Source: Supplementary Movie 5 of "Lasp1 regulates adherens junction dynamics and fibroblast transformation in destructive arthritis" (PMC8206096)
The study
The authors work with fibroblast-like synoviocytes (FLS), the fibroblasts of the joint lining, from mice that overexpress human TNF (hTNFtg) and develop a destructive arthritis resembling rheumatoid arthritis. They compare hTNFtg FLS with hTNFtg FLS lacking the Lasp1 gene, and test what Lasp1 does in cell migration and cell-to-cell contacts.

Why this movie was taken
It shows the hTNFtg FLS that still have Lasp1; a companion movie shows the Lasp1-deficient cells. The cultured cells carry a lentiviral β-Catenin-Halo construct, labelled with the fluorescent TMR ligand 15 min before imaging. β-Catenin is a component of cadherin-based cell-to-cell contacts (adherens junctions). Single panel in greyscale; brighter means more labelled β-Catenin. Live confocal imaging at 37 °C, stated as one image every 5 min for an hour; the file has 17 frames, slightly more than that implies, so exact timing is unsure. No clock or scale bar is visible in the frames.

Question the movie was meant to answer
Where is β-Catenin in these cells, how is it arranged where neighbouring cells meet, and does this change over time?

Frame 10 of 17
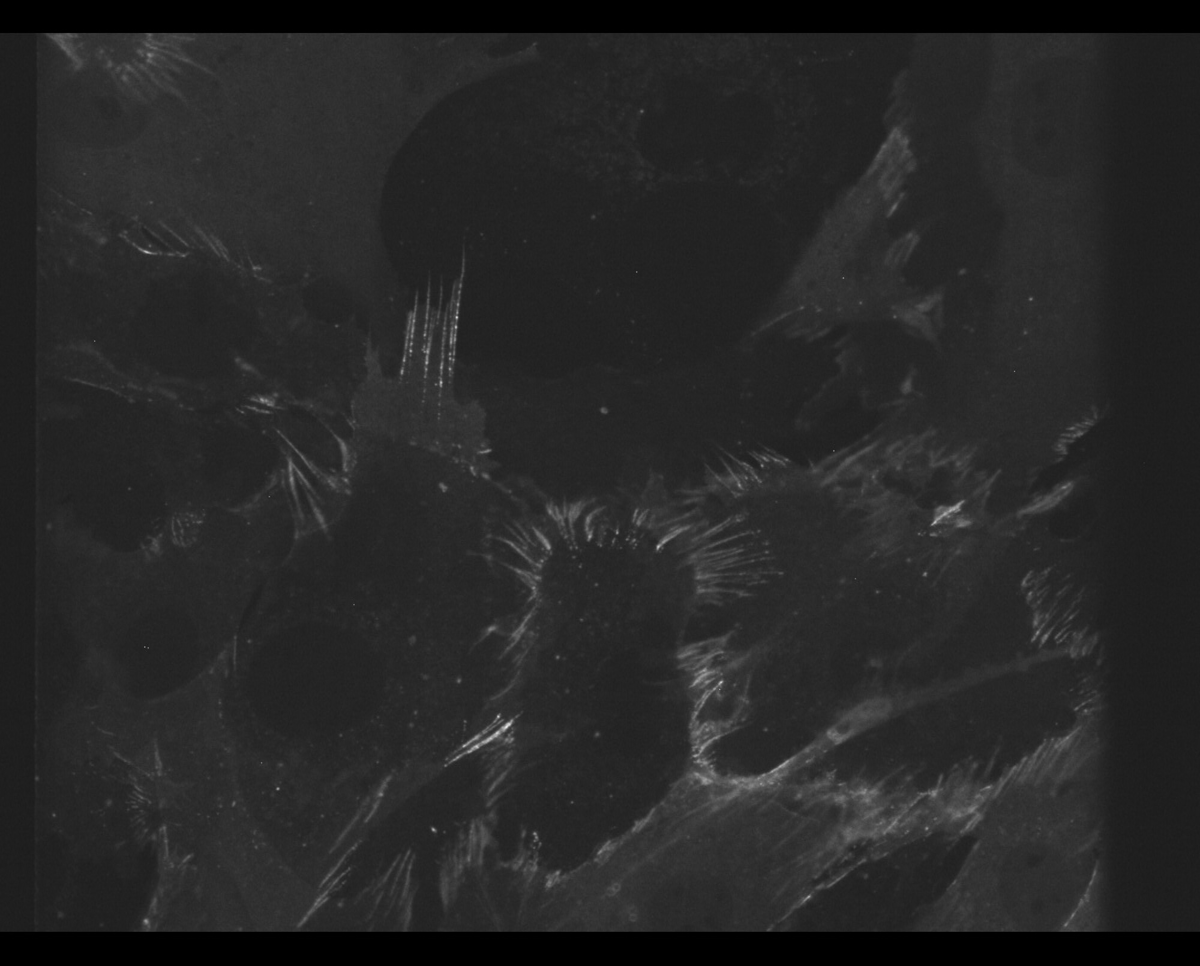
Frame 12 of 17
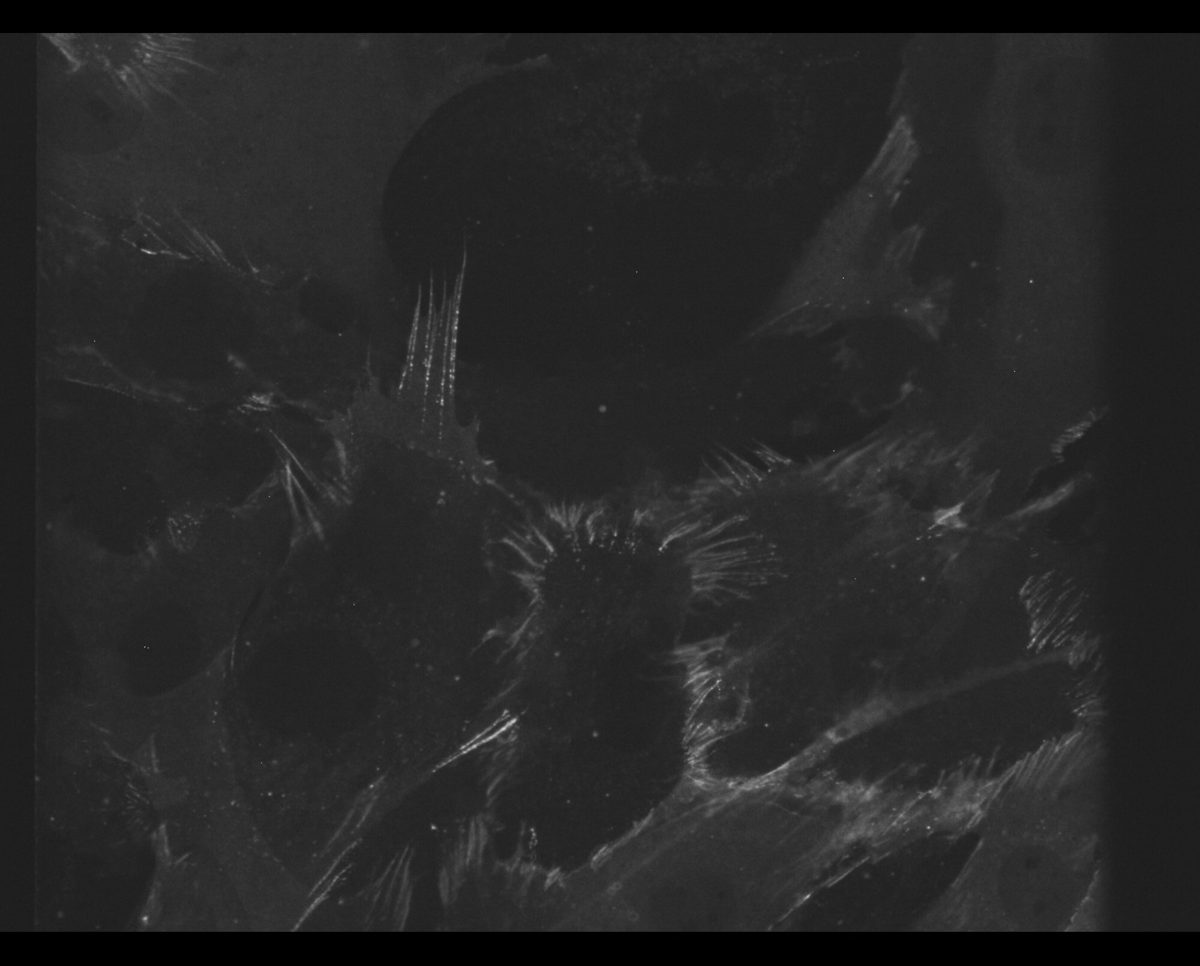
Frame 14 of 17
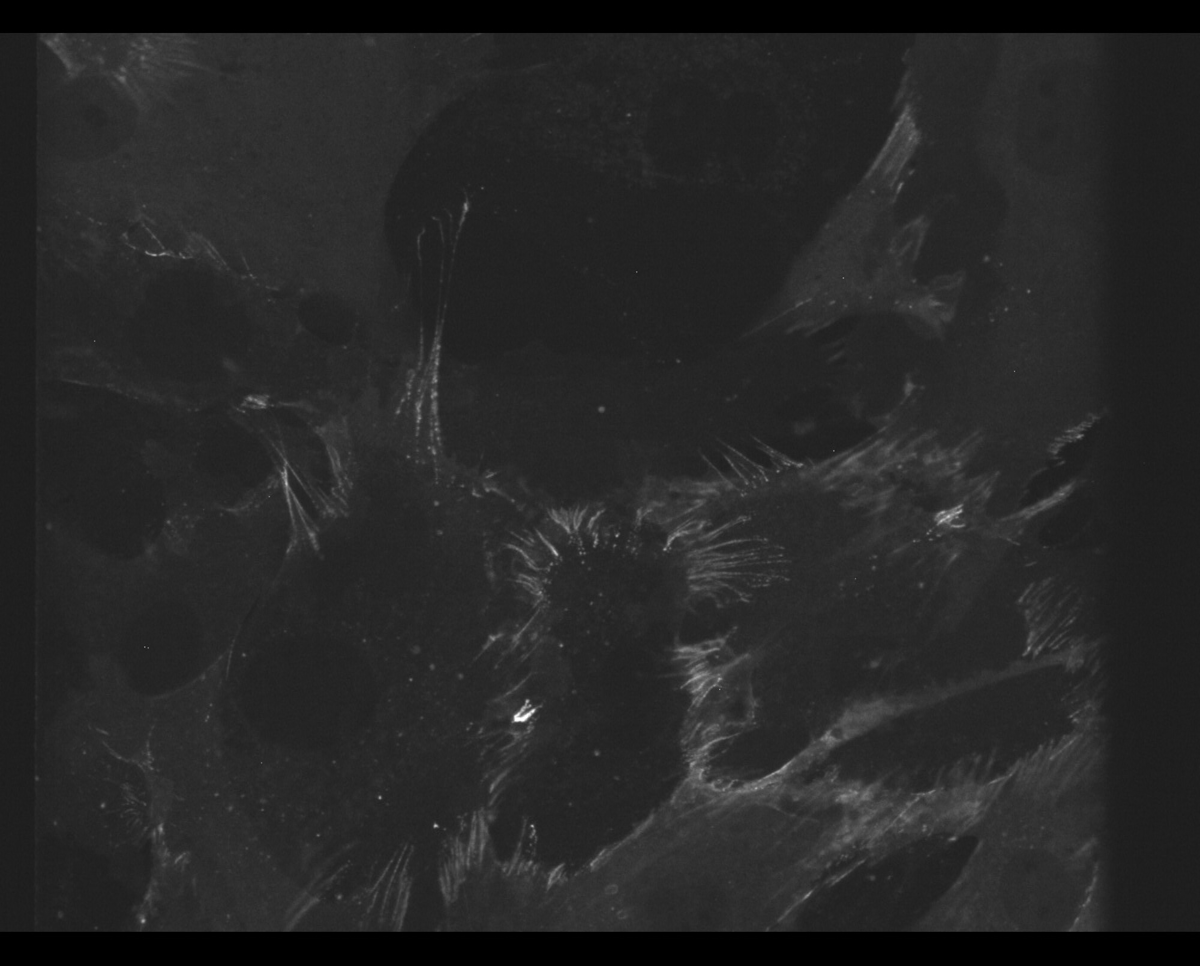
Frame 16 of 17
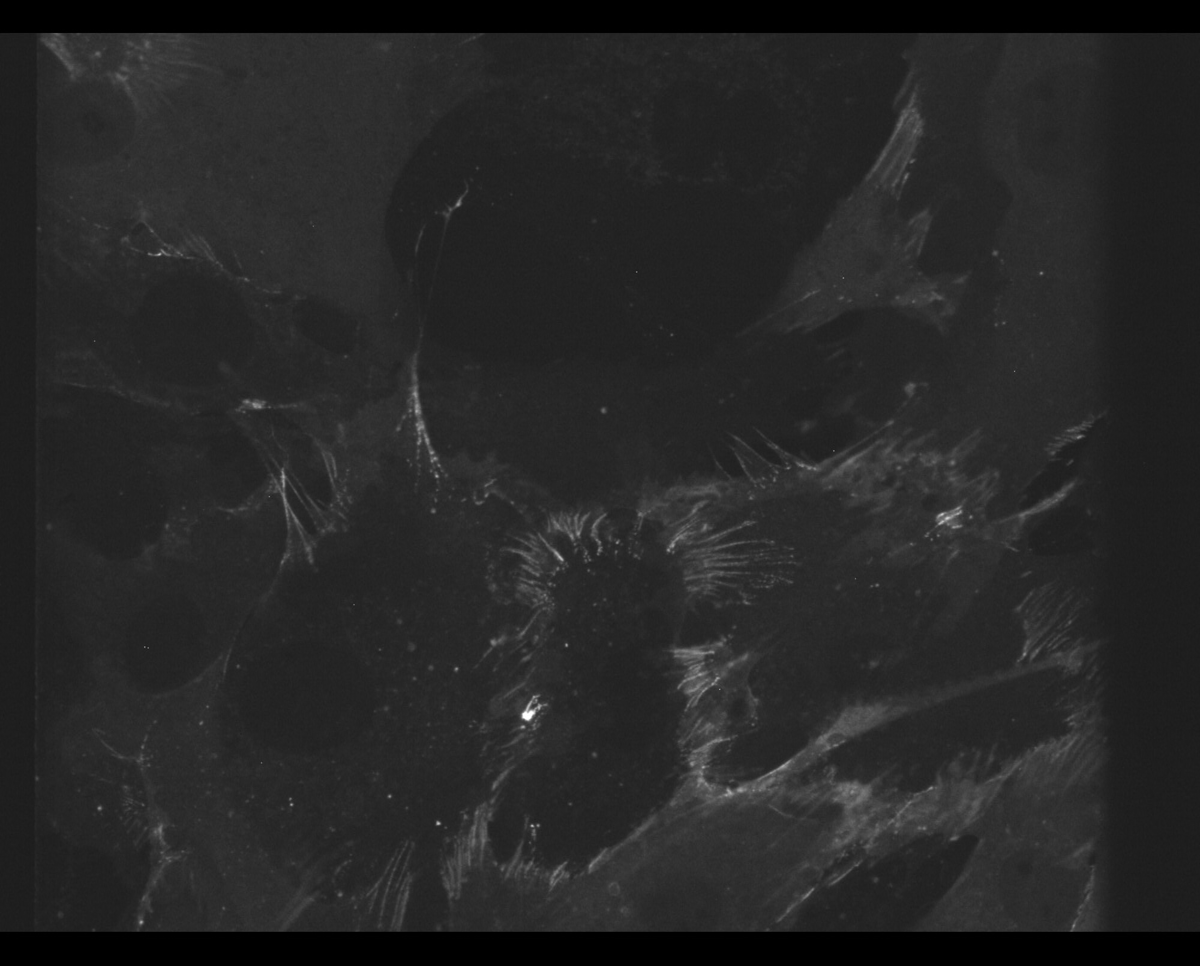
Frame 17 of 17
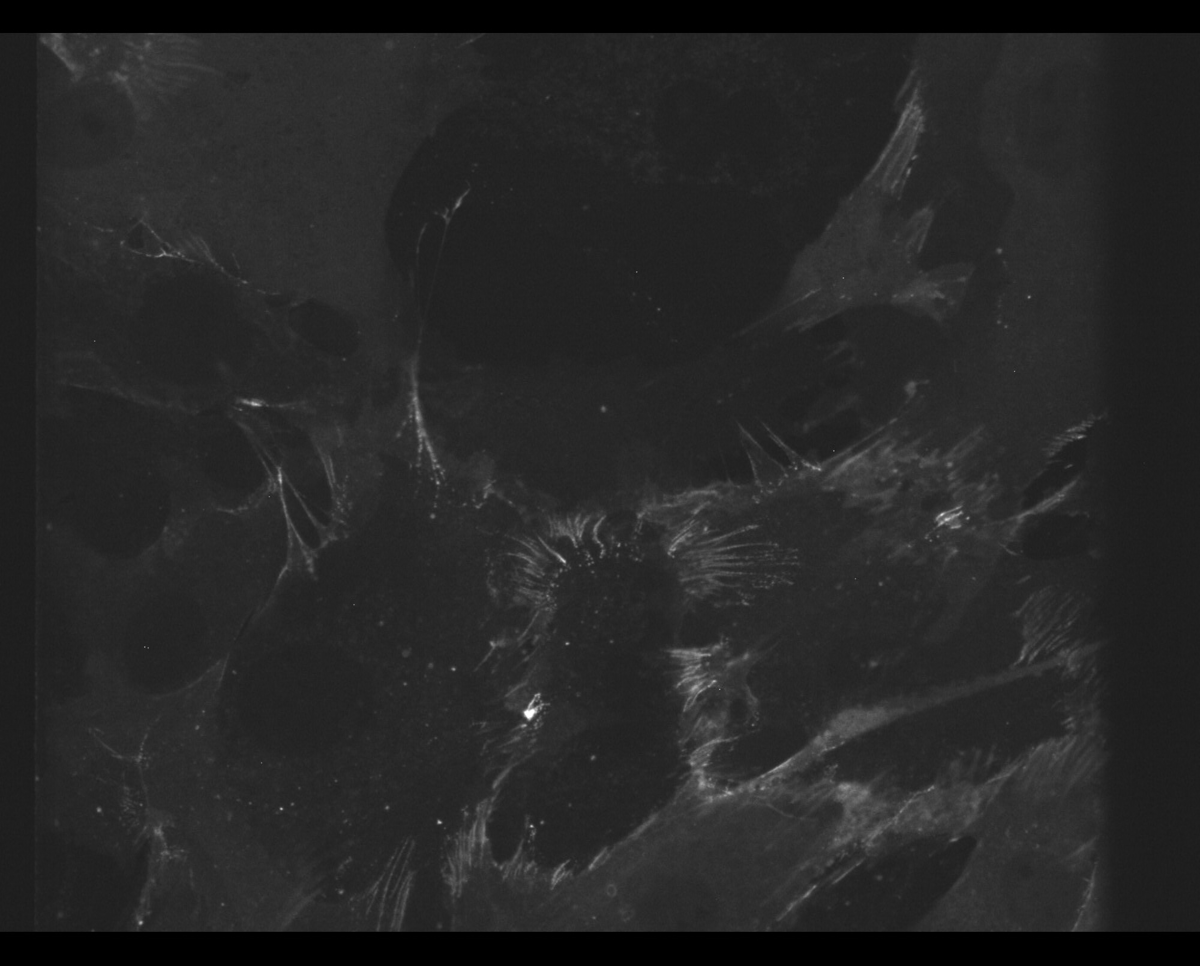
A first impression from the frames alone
Long junction slims and lengthens, then collapses into a durable bright β-Catenin knot. Frames show two streaks converging into a thin wedge (10–13), then a compact and much brighter cluster at the end nearest the central cell (14), which persists to frame 17 without spreading back. My earlier note found little change in the total local signal, which favours compaction of existing protein. Slimming before the change suggests rising tension followed by recoil (inference). The persistence is unexplained: β-Catenin might stay clustered in a cadherin plaque, a membrane fold, or material torn from the neighbour.

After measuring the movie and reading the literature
Torn cell tether leaves a bright adhesion knot
In one event, a thin arm of a joint-lining fibroblast narrows to a thread and is gone by the next frame, while the adhesion streaks at its tip snap toward the neighbouring cell and pack roughly the same β-Catenin signal into a small bright knot that is still there four frames later, when the movie ends.

This movie cannot show whose membrane is in the knot, what force acted, or whether the protein exchanges: it has one label and one plane, and the event occurs once. What follows is about that one event, in one of two tethers that fail in the field.

In cultured arthritic mouse synovial fibroblasts, two β-Catenin streaks join the central cell to a neighbour at lower left. The first reader saw them slim, lengthen and collapse into a bright knot. The pixels confirm the collapse and add that the streaks lie at the tip of a flat arm of the brighter lower-left cell, which is gone in the same interval. The arm is about 35 px wide in frames 1-7, a 5-10 px thread in 12-13 and absent in 14. The streaks lengthen from frame 1, not 10, mainly because the inner end slides into the central cell. Between 13 and 14 they shorten from 68 to 29 px, area falls by a third and mean brightness rises by half. The inner prongs remain while the outer ends fold into a U and then a blob.

Total signal is similar, but how similar depends on the method: +0.3% for the connected object, -5 to -22% with fixed masks, -21% along the whole tether. Clipping hides some knot signal. Focus also moved at frame 14, brightening other fans by 38-61%. A larger focus change at 8-9 shortened the streak by 14 px, but reversed and left no knot.

Failure of the arm followed by recoil is the simplest account, about 75%. The junction did not leave with the arm. That does not settle whether the arm tore behind the junction or the bonds opened and a finger of the central cell sprang back; both send the knot the same way. The knot faded 16% in four frames, so 'durable' is not shown.

The second tether, an upper-left comb, gave way in the same interval but made a bundled strand with a bright tip, not a dense knot. Neither of two other movies opened showed a match; one has a different label and the other different cells, so this says nothing about Lasp1.

The passages read do not describe the event, and Fig. 4d shows the streaks still in place. The nearest known result is pulling-driven transfer of cadherin complexes between endothelial cells. What is left as new is a single clear example of a streak junction collapsing as its partner's arm disappears.

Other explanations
Rivals to recoil, sharing the other 25%: (1) active pull or reorganisation by the central cell without failure of the arm, 8%: the inner end does slide inward during frames 1-13, but this does not explain loss of the arm. (2) New recruitment, 6%: total does not clearly rise, but clipping could hide a modest rise. (3) Streak tilted on end or focus change, 6%: a larger focus change at 8-9 shortened the streak by 14 px, but reversibly and with no knot or U. (4) Vesicle arriving, 2%: none is seen approaching and the prongs join the knot, though the interval could hide one. (5) Other, 3%.
Within recoil, two forms are not separated: (A) the arm tears behind the junction and its tip stays on the central cell; (B) the bonds between the cells break and a finger of the central cell retracts. Both send the knot toward the central cell, so direction argues only against the junction leaving with the arm. Four-frame survival leans slightly to A, or fits a clustered plaque in B.
Common cause of two failures at 13→14: most landmarks move 0-3 px, but the left cell's edge moves 6 and left fan 7 px, with similar steps in later frames, so a shared move of the left cell is possible.

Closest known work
Nearest: PMC3946293 (opened in passages), trans-endocytosis: the more strongly pulling endothelial cell takes in the VE-cadherin complex with catenins and cytoplasm of its partner. Same: unequal pulling leaves junction material with one cell. Different: repeated, two-colour, vesicular. Left as new here: one example, in arthritic synovial fibroblasts, of a long streak junction collapsing into a compact knot when the partner's arm disappears; transfer is not shown. PMC2845098 (opened): discontinuous endothelial junctions on stress fibres, finger overlaps made when one border retracts; no remnant knot in the passages read. PMC4947187 (opened): focal adherens junctions move toward the stronger-pulling cell and internalise from one side; junction stays intact. PMC12152469 (opened): β-catenin clusters form in fibroblast sheets on stretching, not on release. PMC7617726 (migrasomes, abstract only): loose parallel.

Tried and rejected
Drift or splice. Focus alone: unlikely but not fully excluded, since focus changed at 13→14 and shortened the streak reversibly at 8-9. Vesicle arrival. Recruitment as main source of brightness. Start at frame 10. Outer streak signal moving into the knot: beyond 120 px signal falls 23,470→8,154 with no matching gain within 120 px. Movie 6 candidates. My earlier argument that recoil direction favours torn membrane: withdrawn, because bond release predicts the same direction.

